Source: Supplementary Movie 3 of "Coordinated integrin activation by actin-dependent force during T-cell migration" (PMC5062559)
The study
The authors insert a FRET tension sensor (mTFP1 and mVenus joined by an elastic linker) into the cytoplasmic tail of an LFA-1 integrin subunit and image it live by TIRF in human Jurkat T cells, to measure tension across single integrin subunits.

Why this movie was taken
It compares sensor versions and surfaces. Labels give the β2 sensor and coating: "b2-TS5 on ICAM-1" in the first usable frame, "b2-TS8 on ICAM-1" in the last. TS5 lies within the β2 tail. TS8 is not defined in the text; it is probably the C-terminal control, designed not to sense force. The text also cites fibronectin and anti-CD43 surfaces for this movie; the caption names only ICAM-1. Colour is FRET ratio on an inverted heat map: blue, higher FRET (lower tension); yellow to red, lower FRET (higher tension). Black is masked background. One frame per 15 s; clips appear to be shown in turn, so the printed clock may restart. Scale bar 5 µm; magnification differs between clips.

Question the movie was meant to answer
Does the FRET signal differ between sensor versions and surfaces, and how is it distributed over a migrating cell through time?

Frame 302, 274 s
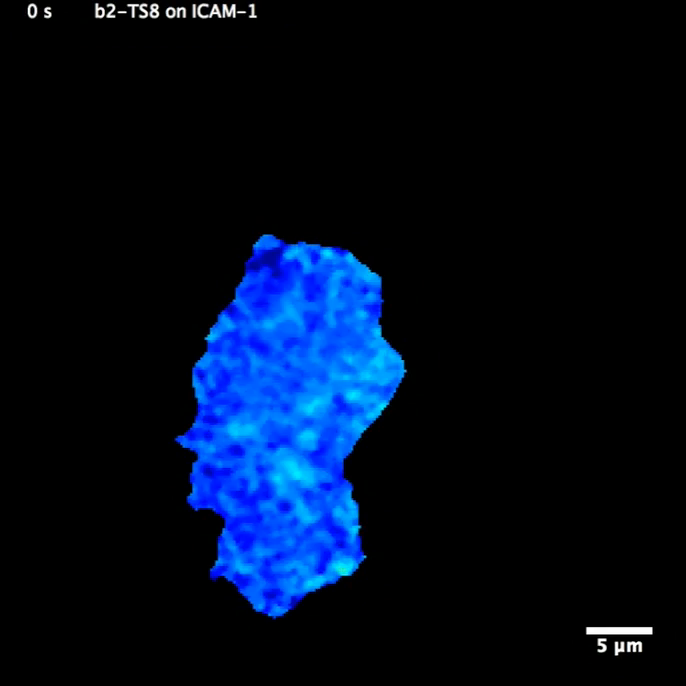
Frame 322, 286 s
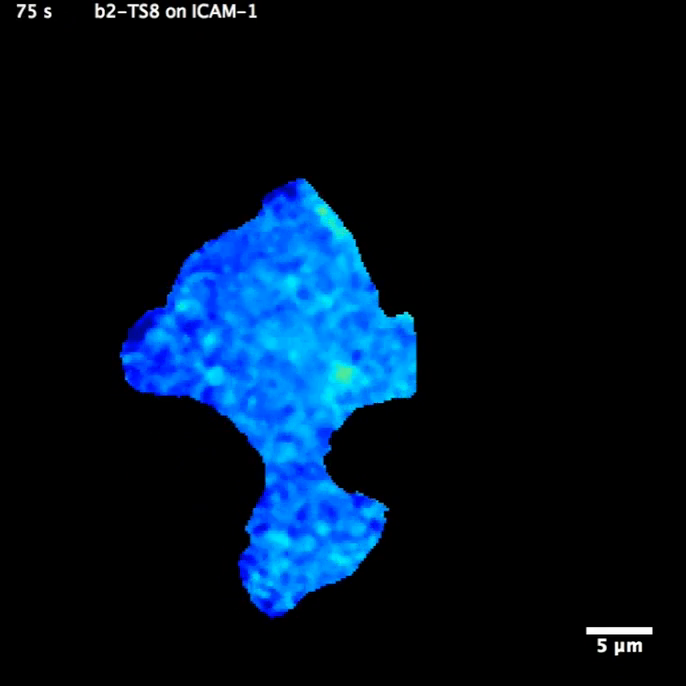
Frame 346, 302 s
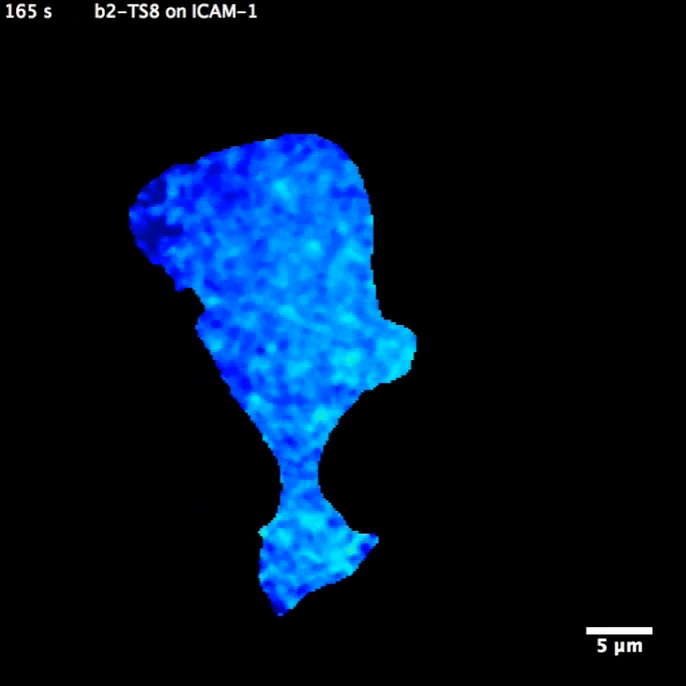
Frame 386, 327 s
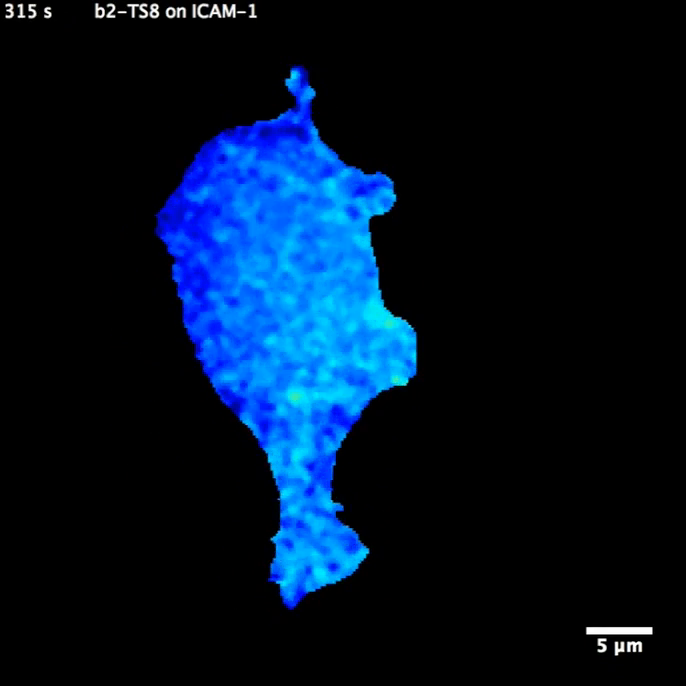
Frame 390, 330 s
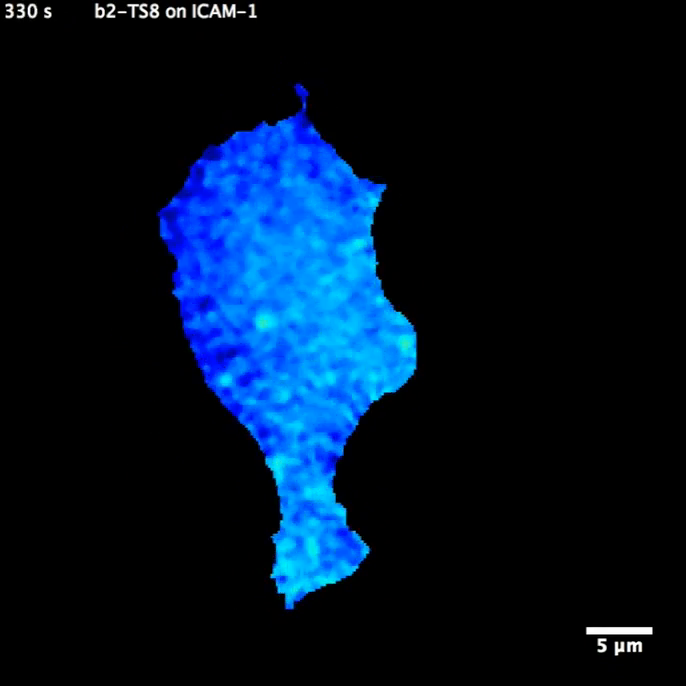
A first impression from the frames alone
The control's FRET gradient could be a map of contact age made by uneven photobleaching. Seen: the outer front, which recently gained contact, reads highest FRET. The long-held flank reads lower, and the rear lobe, isolated by its neck, becomes relatively lower after about 120-165 s. Established: TIRF bleaches only membrane near the glass, and acceptor bleaching lowers apparent FRET. Inference: new contact brings unbleached sensor from the upper membrane, while old or poorly exchanging contact accumulates bleached acceptor. A single whole-cell correction cannot remove that, which fits the gradient appearing in the uncorrected version as well. It could also make TS5's new lobes look unloaded. A weak gradient at 0 s means that geometry, crowding or optics may also contribute.

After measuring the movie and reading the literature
Control sensor's gradient only partly follows contact age
In a force-insensitive control cell, newly attached membrane reads higher FRET than long-attached membrane, but the slope is already there in the first frame, so bleaching during the movie can explain only part of it, if any.

What could not be tested comes first: no acceptor or intensity images are supplied, so bleaching was never measured by place. Its role is inferred.

The cell carries the control version of the LFA-1 sensor, which should not feel force, so its FRET ought to be even. It is not. Decoded to FRET ratio, the outer-left front reads about 1.65-1.7, the right flank about 1.45, and the rear lobe drops below the body from about 90-120 s. The pattern is real, and the same cell without correction shows it too, r = 0.98-1.0.

The proposed cause is that membrane near the glass slowly loses acceptor while new contact brings unbleached sensor from above. Bleaching is strong: the authors' curve for this cell falls from about 1.5 to 1.07. Newer contact reads higher in 4 of 4 low-force cells, and the excess grows with time in 3 of 4, including both TS8 controls. In the fourth, F766A, it is flat, more like an edge or weak-signal effect.

Contact age is nevertheless not the main map. A gradient is present in the first frame in 4 of 4. In 3b, membrane occupied throughout has the same slope at the start and end (-0.0123, -0.0121). A plane from its first frame explains 45% of later variance, against 11% for unmixed bleach-by-age; adding the full bleach map to the plane makes it worse, 15%. Scaled to about a third, age does help in 3b, as it helps in 1b and F766A, but not in F754A. New contact on the left gains more than bleaching allows up to 150 s, on the right little. Late, older front membrane outreads the newest, and a re-covered notch shows no jump. Edges about to detach also read high in 3 of 4, and new contact is noisier in 3 of 4.

My reading is a standing gradient plus a modest age component, at about 55%; geometry and weak signal with no bleaching remain a serious rival.

For the paper the consequence is limited. Whole-cell force values come from first frames. Control FRET linked to protrusion is already plotted in Supp Fig 6a without explanation, although Fig 7h does not show edge-high control FRET. The TS5 result has the opposite sign. Falsely unloaded TS5 or TS3 lobes are not supported in 3 of 3 noisy clips. Edge artefacts and probe movement in ratio imaging are known. The deciding test is acceptor brightness under direct excitation, mapped against contact age at several exposures.

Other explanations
1. Contact-age bleaching alone (about 8%). For: age alone gives fitted R2 0.30 in 3b; excess grows in 3 of 4 low-force cells. Against: gradient at 0 s in 4 of 4; left-right asymmetry; position outperforms age in 3b.

2. Geometry, optics, membrane height or low-signal division, with no bleaching part (about 33%). For: new contact is noisier in 3 of 4 (ratios 1.10, 1.31, 1.34); edge about to be lost, which is not new, also reads high in 3 of 4 (+0.07, +0.05, +0.09); F766A excess is flat; in F754A age adds nothing to position. Against: growth over time in both TS8 cells; F754A new contact is not noisier (0.9) and its about-to-be-lost edge reads low (-0.064, 0 of 7 above stable), though a front-rear height difference could also give that.

3. Intracellular pool with low ratio. For: 1b has a smooth low-FRET central patch. Not testable without intensity images; counted in 2.

4. Purely static optical field as sole cause (about 2%). Against: the 60 s cohort falls from 1.67 to 1.53 by 150 s as the front passes, though it shrinks from 24 to 16 um2; the F754A gradient travels with the cell.

5. Display or correction artefact (about 2%). Against: same pattern with and without correction, little saturation.

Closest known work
Nearest: PMC8418531 (opened at passages), false ratio gradients at cell edges from noise, background subtraction and division by small numbers. Same: spurious edge gradients in ratio imaging. Differs: cause is not bleach history. What is left as new is only the contact-age dependence after whole-cell bleach correction in a tension-sensor control, and its cause is untested.

PMC2517613 (opened at passages): biosensor movement distorts FRET maps, corrected by FRAP-based diffusion modelling. Differs: activated sensor, not bleached acceptor.

PMC5062559 (source, opened): whole-cell correction and protrusion-linked control signal; no contact-age map.

PMC9009774 (not opened, abstract): ratio-stack processing toolkit. Five title-and-abstract searches returned no contact-age bleaching of a tension sensor; a limited search.

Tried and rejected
- Reading local bleach rates from Movie 7's uncorrected panel: the corrected-versus-uncorrected slope did not rise as a multiplicative correction should, perhaps from nonlinear decoding of cyan-green colours. I used the corrected panel and the published mean curve, so 'uncorrected' values for new contact are derived, not measured.
- First rear-lobe split failed (neck row wrong, no values); redone with a fixed row.
- Re-covered notch: 1.59 vs ring 1.56 after, but already 1.61 vs 1.58 before loss. Null. The hole has straight edges and may be a mask fault.
- Falsely unloaded lobes in TS5/TS3: new minus stable -0.04 +/- 0.03, +0.03 +/- 0.03, +0.03 +/- 0.02; age R2 0.003 or less. No support in 3 of 3, but too noisy to exclude about 0.05. The same measure finds the effect in 4 of 4 low-force clips.
- Bleach budget for 1b, F754A and F766A: no bleach curve identified for these cells, so the quantitative test rests on one cell.

